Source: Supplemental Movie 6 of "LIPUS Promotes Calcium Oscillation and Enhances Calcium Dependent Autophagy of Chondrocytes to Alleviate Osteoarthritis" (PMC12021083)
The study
The authors apply LIPUS, a mild mechanical stimulus used in physical therapy, to cartilage cells (chondrocytes) in an osteoarthritis-like state, and study calcium signalling, autophagy and the ion channel TRPV4.

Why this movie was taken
It belongs to a set of three (Movies 6-8) comparing LIPUS alone, TRPV4 knock-down by siRNA, and the TRPV4 blocker GSK205. From the order in the text, this should be the LIPUS-alone comparison group, but no label in the frames shown confirms it. Primary mouse chondrocytes, apparently IL-1β-treated to mimic inflammation, are loaded with Fluo-4 AM (green, brighter when cytosolic calcium rises) and filmed by fluorescence microscopy. Single panel; the printed clock (min:sec) runs from 00:01 to 04:57. The methods state one image every 0.5 s. The opening is labelled "Before LIPUS"; LIPUS (1.5 MHz, 30 mW/cm², 20% duty cycle) is applied during part of the recording. No scale bar is visible in the frames shown.

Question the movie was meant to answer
How does calcium in individual chondrocytes behave before, during and after LIPUS, as a comparison for cells with TRPV4 reduced or blocked?

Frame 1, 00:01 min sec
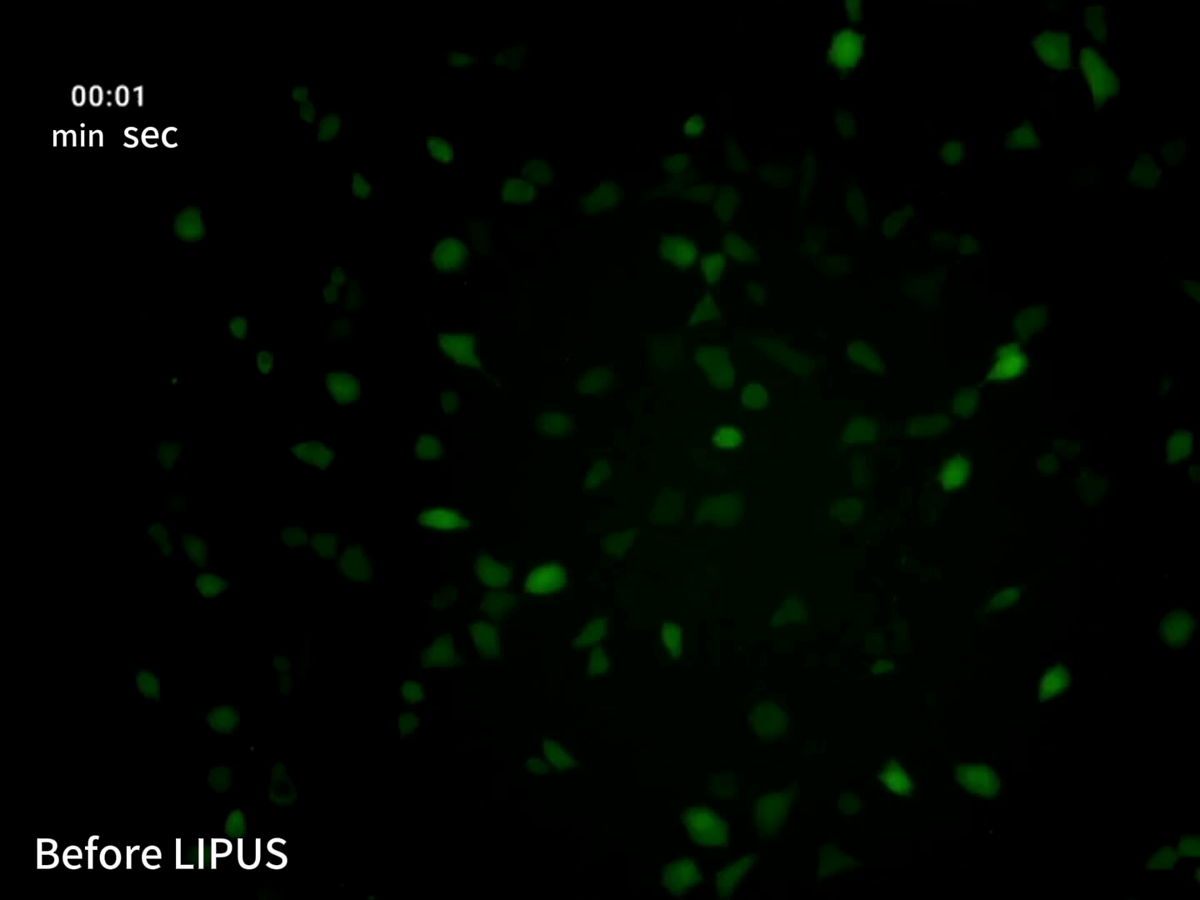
These are primary mouse chondrocytes, the cells that build and maintain cartilage matrix, spread sparsely in culture and apparently primed with IL-1β to mimic osteoarthritic inflammation. Chondrocytes normally sense joint loading partly through calcium: pumps hold cytosolic calcium near 100 nM, far below the levels outside the cell and in the ER, so even brief opening of a membrane channel such as TRPV4, or of IP3 receptors on the ER, produces a sharp rise that Fluo-4 reports as brightening. In other chondrocyte work, such signals regulate matrix genes, and calcium can also feed into autophagy. The experiment asks whether the mild, pulsed mechanical input of LIPUS engages this pathway, and in which cells.

Before stimulation, the population looks mostly quiet but heterogeneous: many rounded, polygonal or short spindle-shaped cells are dim, while a scattered minority are several times brighter, with no shared front or cluster that would suggest a spreading wave. The bright cells may be caught in a spontaneous transient or hold higher resting calcium, but Fluo-4 is non-ratiometric, so greater dye loading or a thicker, rounder cell body would look the same. One frame cannot separate these; each cell's own change over time will.

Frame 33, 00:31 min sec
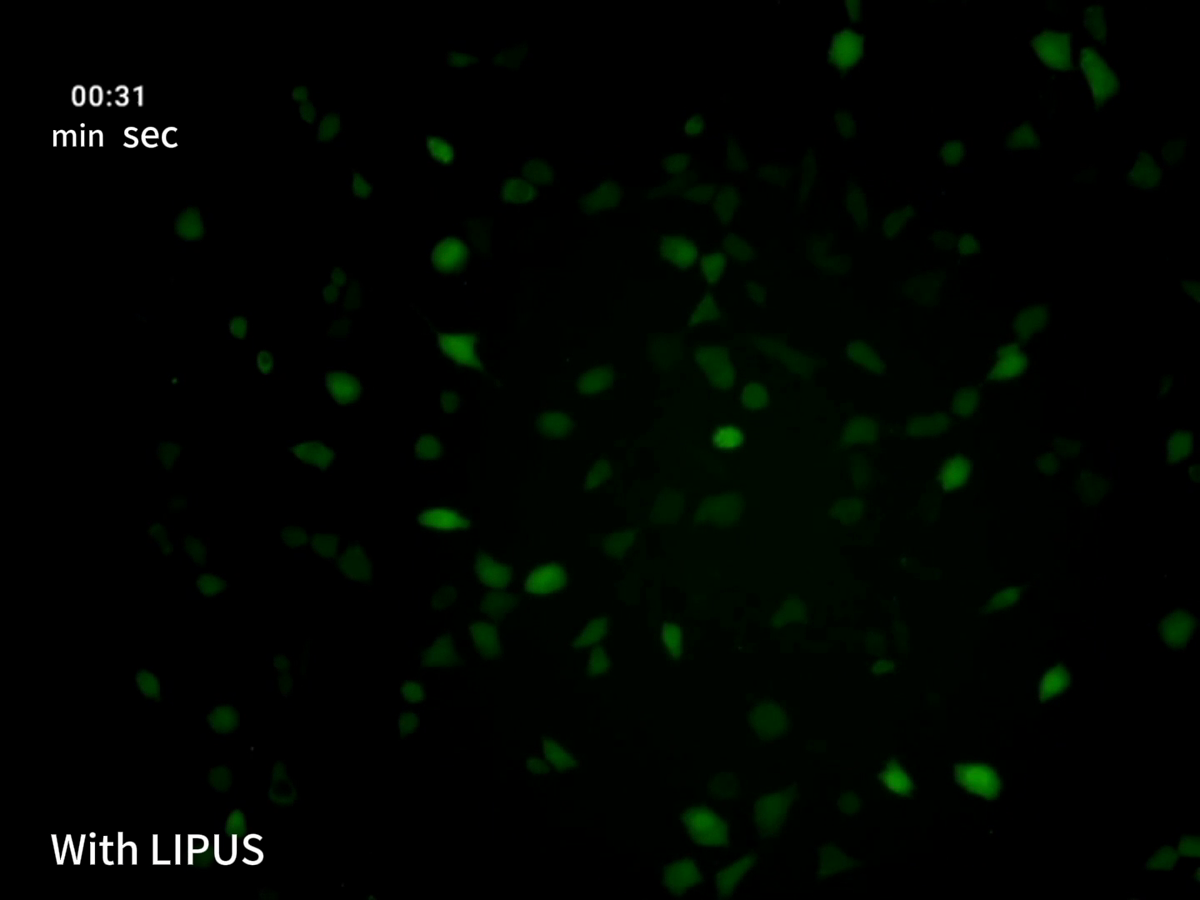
The chondrocytes spend nearly all of this interval unstimulated, and a sizeable minority is already changing its calcium. About three quarters of the cells hold within 10%, but roughly ten climb by 20-60% and a similar number fall, each on its own schedule. One bright spindle-shaped cell, at the end of a short chain of neighbours, loses about 40% of its signal, as expected if pumps such as SERCA and PMCA were clearing an earlier calcium rise. A rounded cell near the field's edge climbs from about 00:05, peaks near 00:22 and is back near its starting level by 00:31, so it probably fired a spontaneous transient. One cell in a small cluster above the centre drops within the first seconds, apparently ending another. Bleaching would dim cells together, so these are mostly single-cell calcium changes; the bright cells that hold steady may instead carry more dye or be thicker.

LIPUS comes on at 00:29, and no synchronous rise has appeared by 00:31. Two seconds can exclude only an immediate population-wide channel opening. The spontaneous activity, including climbs still under way at onset, is the baseline any LIPUS effect must exceed.

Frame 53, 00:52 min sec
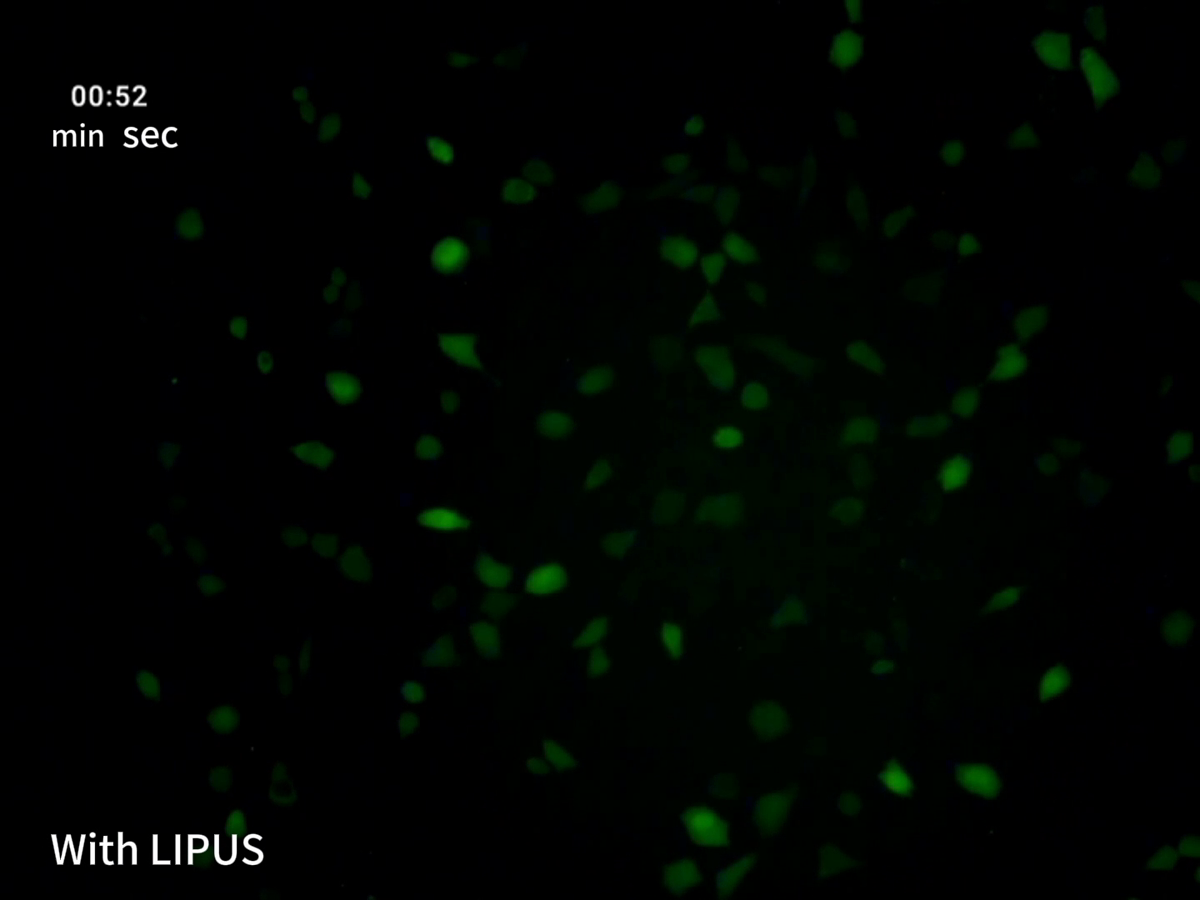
LIPUS has now run for 23 s, and the chondrocytes still show no collective calcium rise; about four fifths hold within 10%. In the small cluster above the centre, one cell climbs from about 00:37 and more than doubles by 00:51, to about the level of its neighbour. The cells touching it barely change, so its calcium rise is not visibly spreading through gap junctions or released ATP. A small cell between that cluster and the field's edge more than doubles from its resting level, starting about when the sound came on, and peaks near 00:46.

Several cells that were already climbing before LIPUS now turn over: a spindle cell in the left-hand column near 00:36 and an oval cell toward the lower edge near 00:40. The compact bright cell near the centre falls by about a third, and the edge cell that fired earlier finishes its recovery. Falls slightly outnumber rises.

Because those climbs predate the sound, their peaks cannot be credited to it. The two fresh risers could be early LIPUS responders, through TRPV4 or another route, or more spontaneous transients. If LIPUS acts here, it acts on a subset of cells and not all at once.

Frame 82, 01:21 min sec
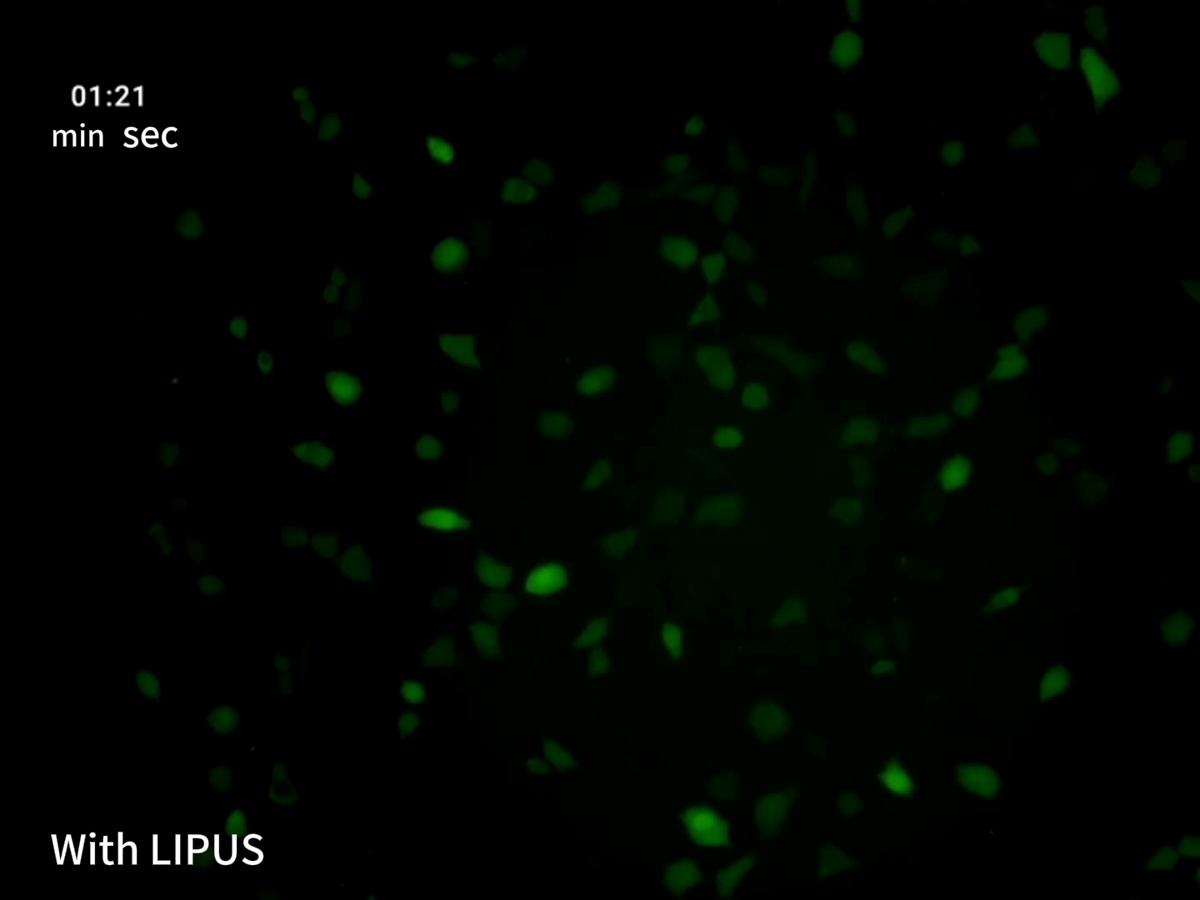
The cluster chondrocyte ends its transient abruptly: still bright at 00:53, it is back to its resting level by about 00:57, while its touching neighbours stay nearly constant. It had taken some 13 s to climb. Calcium transients usually rise fast and decline more slowly, so this reversed shape does not fit simple pump-driven recovery well. The fall confined to one cell still rules out bleaching and a spreading signal.

Other cells fire meanwhile. A thin spindle cell toward the lower left, almost invisible at rest, brightens about tenfold to a peak at 00:59 and then vanishes within seconds. The upper of two small rounded cells nearby fires near 01:02 and is climbing again by 01:21, and a cell left of the centre is on its second climb, having crested earlier. A large rounded cell in the left-hand column peaks at 01:00 and falls, while the large oval cell below and left of the centre keeps rising.

Peaks come somewhat more often than before: about 16 in 52 s of LIPUS against about six in the first 28 s. They remain out of step and several climbs predate the sound, so a modest LIPUS effect is possible but not shown, and TRPV4 cannot be identified as the source.

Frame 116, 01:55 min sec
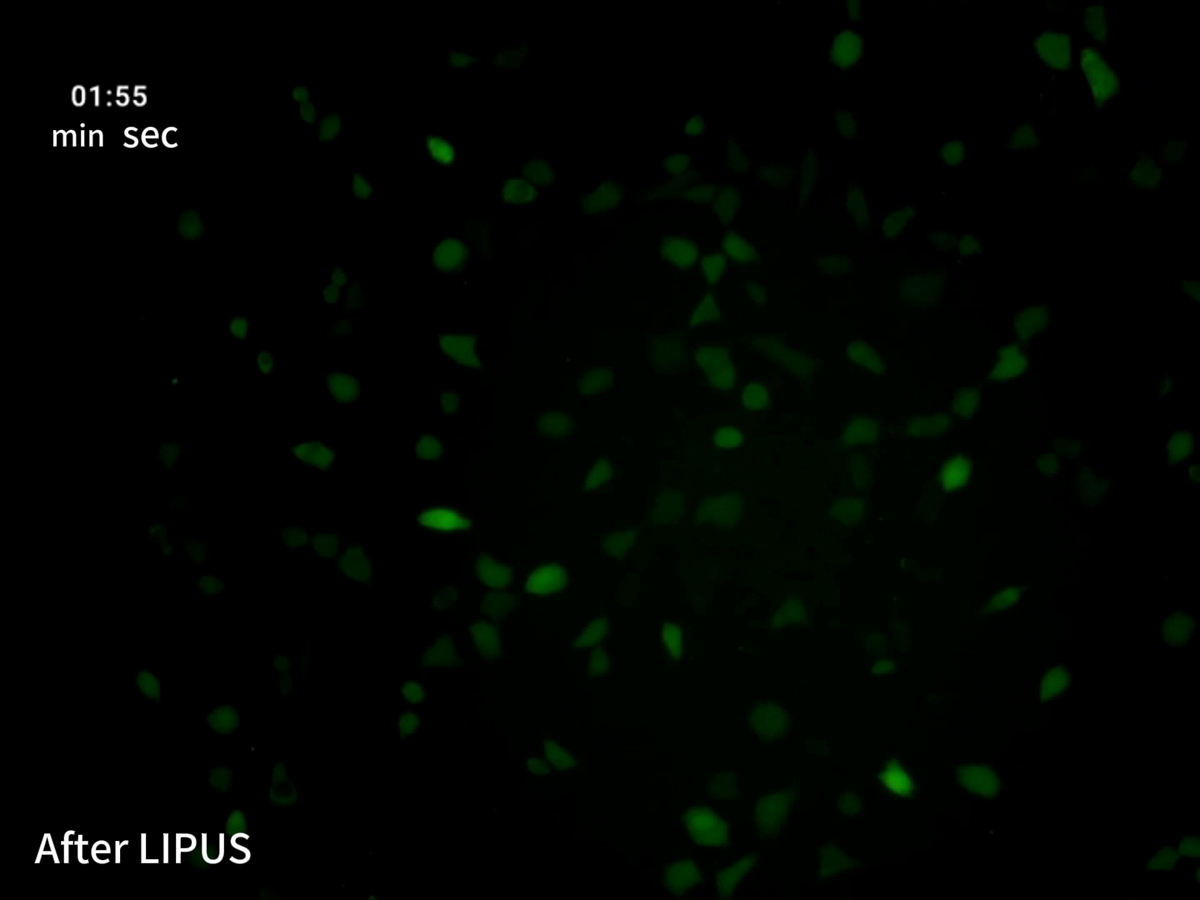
The chondrocytes come out of about a minute of LIPUS without a collective response: the sound stops at 01:30 and the cells neither drop together nor rebound. Falls now clearly outnumber rises, with about ten cells losing 20% or more by 01:55 and only two gaining as much, but they are staggered and many began while LIPUS was still on. The upper of the paired small cells peaks at 01:24 and is at rest by 01:32. The cell left of the centre stays high until about 01:36 and then drops, and the large oval cell below and left of the centre climbs to 01:34 before falling. The decline therefore follows each cell's own course, not the switch-off, and steady neighbours argue against bleaching.

Fresh pulses continue: the lower of the paired cells brightens briefly around 01:30, and a cell just below the one left of the centre around 01:50.

By 01:55 the same cluster cell has more than doubled again, with its neighbours flat. A repeat after recovery suggests a cell-autonomous oscillator, probably IP3-driven ER release with refilling by calcium entry, and shows that firing does not require ongoing ultrasound. It could still be a lingering LIPUS effect or spontaneous activity.

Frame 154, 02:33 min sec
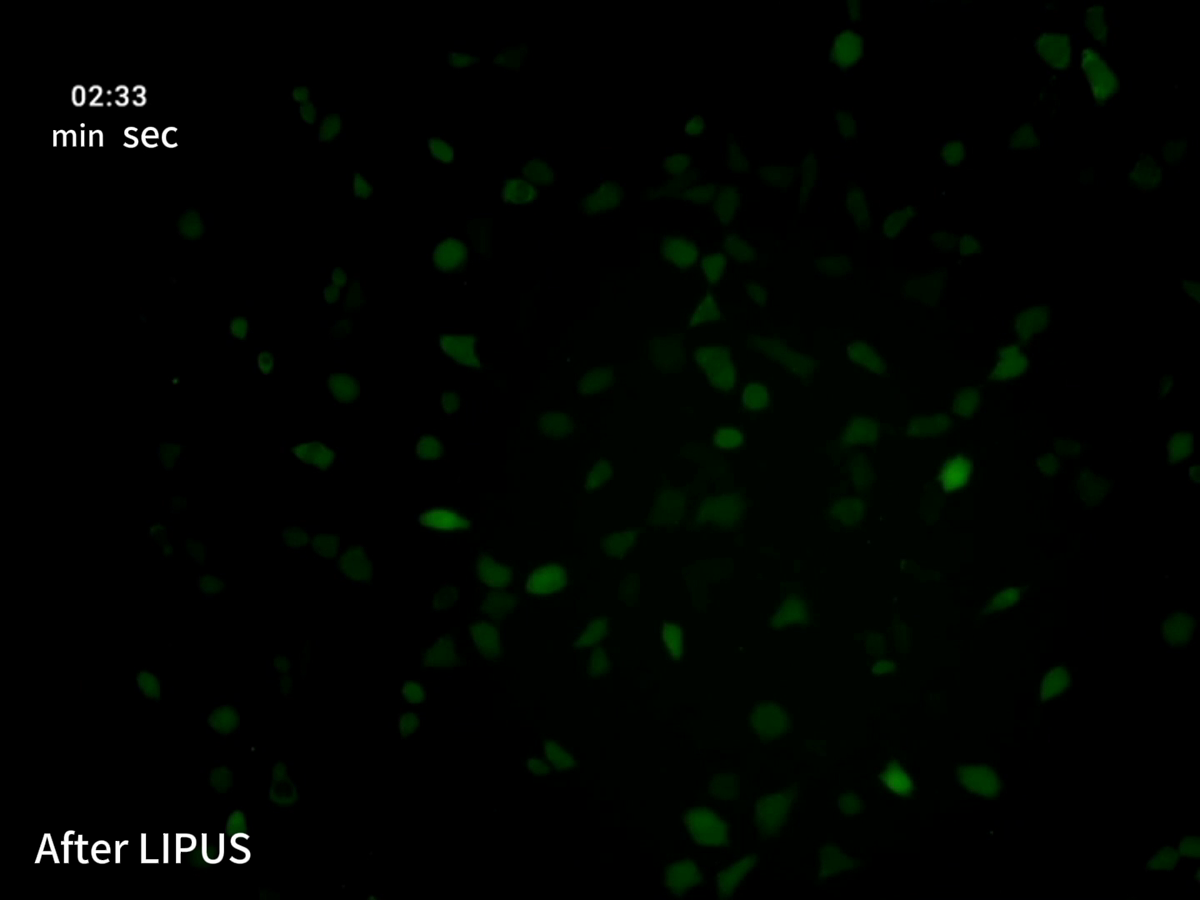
Single chondrocytes keep firing out of step, 25 s to a minute after LIPUS ended, with no delayed population-wide rise. The cluster cell above the centre reaches its second peak near 01:59 and falls to rest by about 02:04, some 68 s after its first peak. Again it climbed for about 10 s and collapsed in a few. Two like-shaped pulses beside flat neighbours strengthen the case for a cell-autonomous oscillator, although two cannot establish a rhythm.

A broad, dim cell just below that cluster fires next: it rises from about 01:58, reaches two and a half times its resting level near 02:08 and is back by about 02:16. The cells between the two stay steady, so a relayed wave is unlikely; released ATP reaching one sensitive cell remains possible.

The bright oval cell toward the upper left loses about half its signal, mostly by 02:12, and two other long-bright cells, a spindle on the left and one near the lower edge, also step down. These look like sustained calcium elevations ending one cell at a time. The short pulses are no more synchronised than before the sound, and none shows whether TRPV4 contributes.

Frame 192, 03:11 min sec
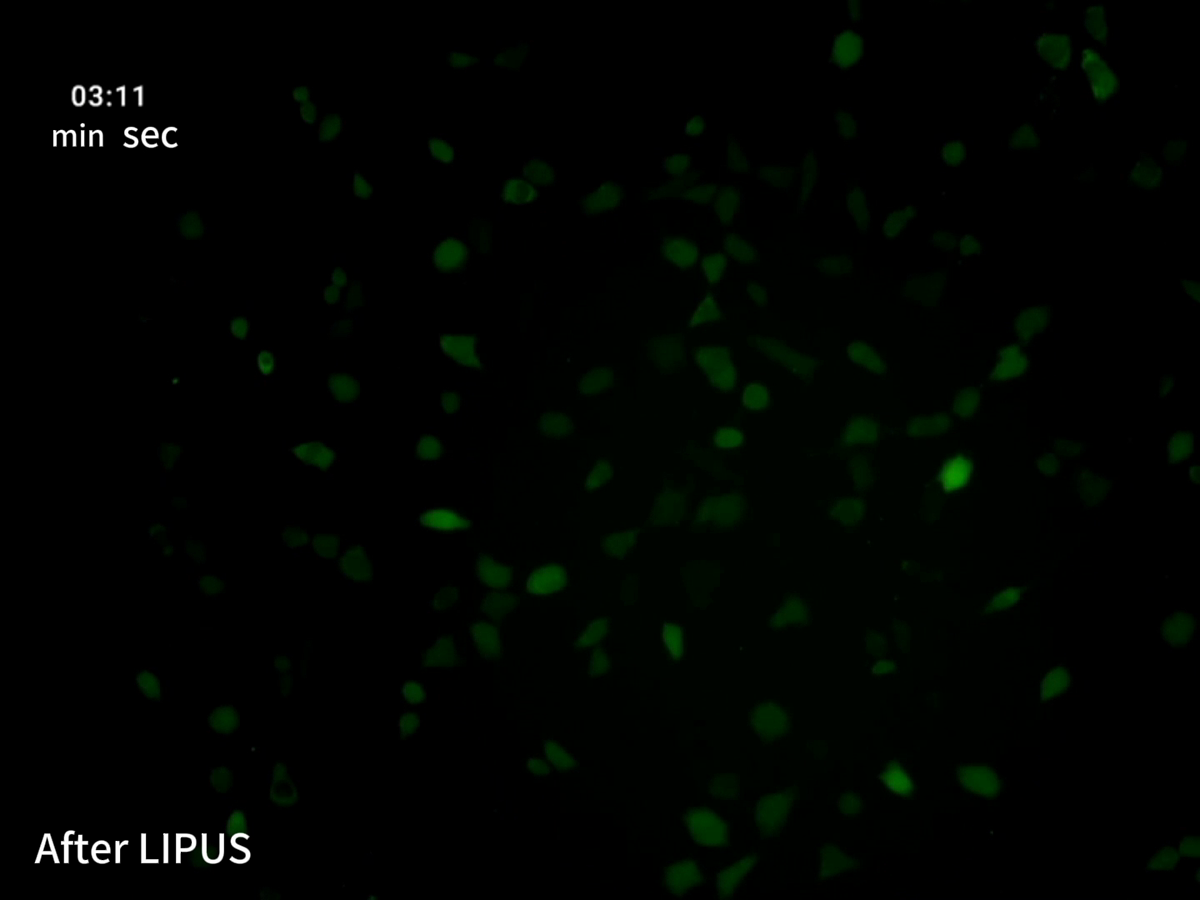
The chondrocytes are quieter about one to one and a half minutes after LIPUS ended: more than nine in ten hold within 10%. The cluster cell above the centre nevertheless fires a third pulse. It climbs from about 02:38, more than doubles by 02:49 and is dim again by about 02:54, while the cells touching it stay flat. It comes about 50 s after the second, compared with 68 s between the first two, so the cell is pulsing repeatedly but not on a fixed clock. That supports a cell-autonomous oscillator, probably paced by ER refilling and IP3 receptor recovery. The broad cell below, which followed the previous pulse, stays silent this time, so it is not simply driven by the cluster cell.

Two slower changes run alongside. A small cell toward the left, with dye in a rim around a dark interior, brightens by about 60% by 03:11, and the compact bright cell right of the centre climbs to a crest near 03:03. Such ramps could reflect sustained calcium entry or failing clearance in a stressed cell, though a slight focus shift could contribute in the rimmed cell. Neither is clearly linked to LIPUS, and a late population-wide response now looks less likely.

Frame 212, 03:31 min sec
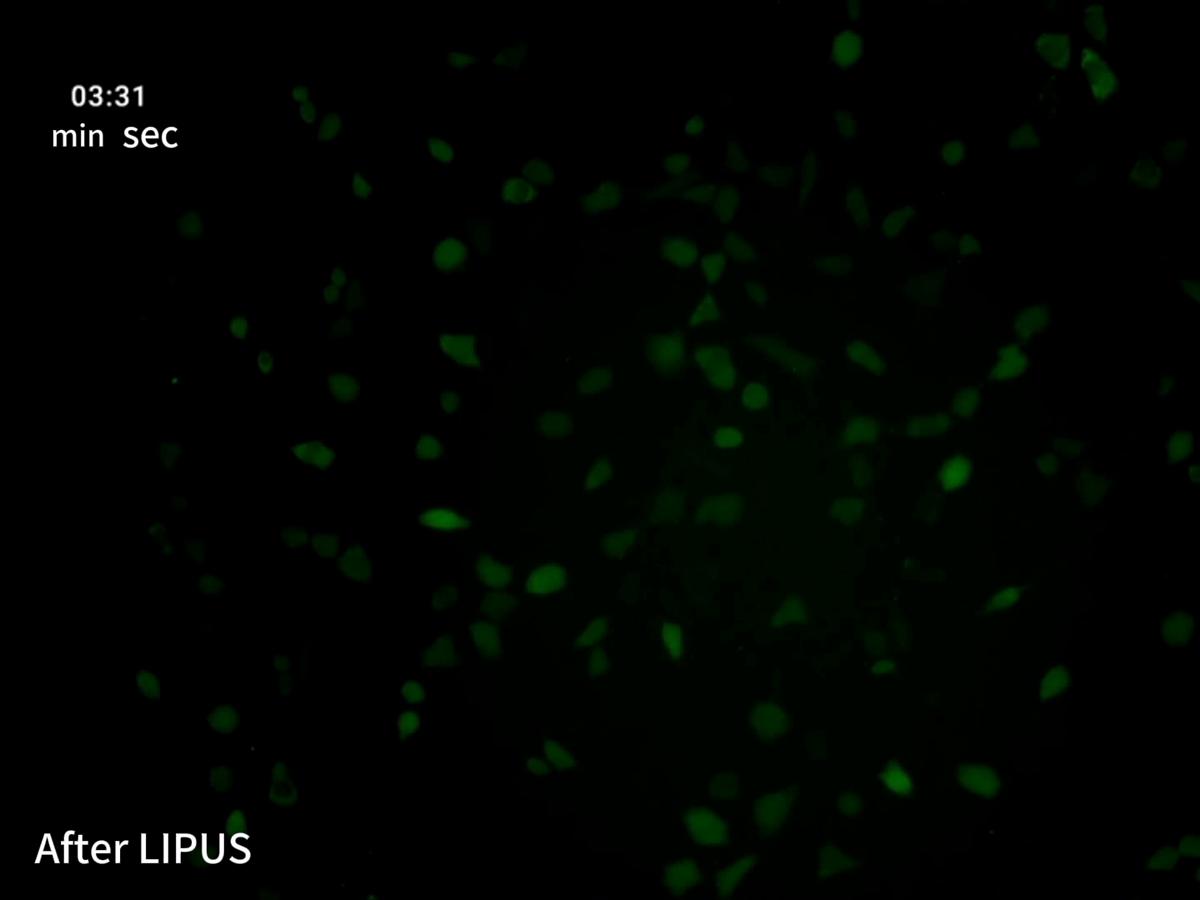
Several chondrocytes signal again about two minutes after LIPUS, still out of step. The cluster cell above the centre fires its fourth pulse, climbing from about 03:12 to a peak at 03:23 and dim by 03:28, beside steady neighbours. Successive peaks are now 68, 50 and 34 s apart, so by the printed clock this cell is pulsing faster as time goes on. That fits an oscillator whose refilling or stimulus is changing, rather than chance firing.

The broad, dim cell below the cluster starts to climb from about 03:19 and has more than doubled by 03:31. It trailed the cluster cell's second pulse in the same way but ignored its third, and the cells between stay flat, so any coupling, perhaps by ATP, is occasional; coincidence is equally possible. The lower of the paired small cells toward the lower left also fires, more than doubling by 03:28 and already falling at 03:31.

Meanwhile the compact bright cell right of the centre loses over a third of its signal and the small rimmed cell about half. Their ramps were reversible, which weakens the idea of failing clearance. None of this identifies TRPV4 or ties the activity to LIPUS.

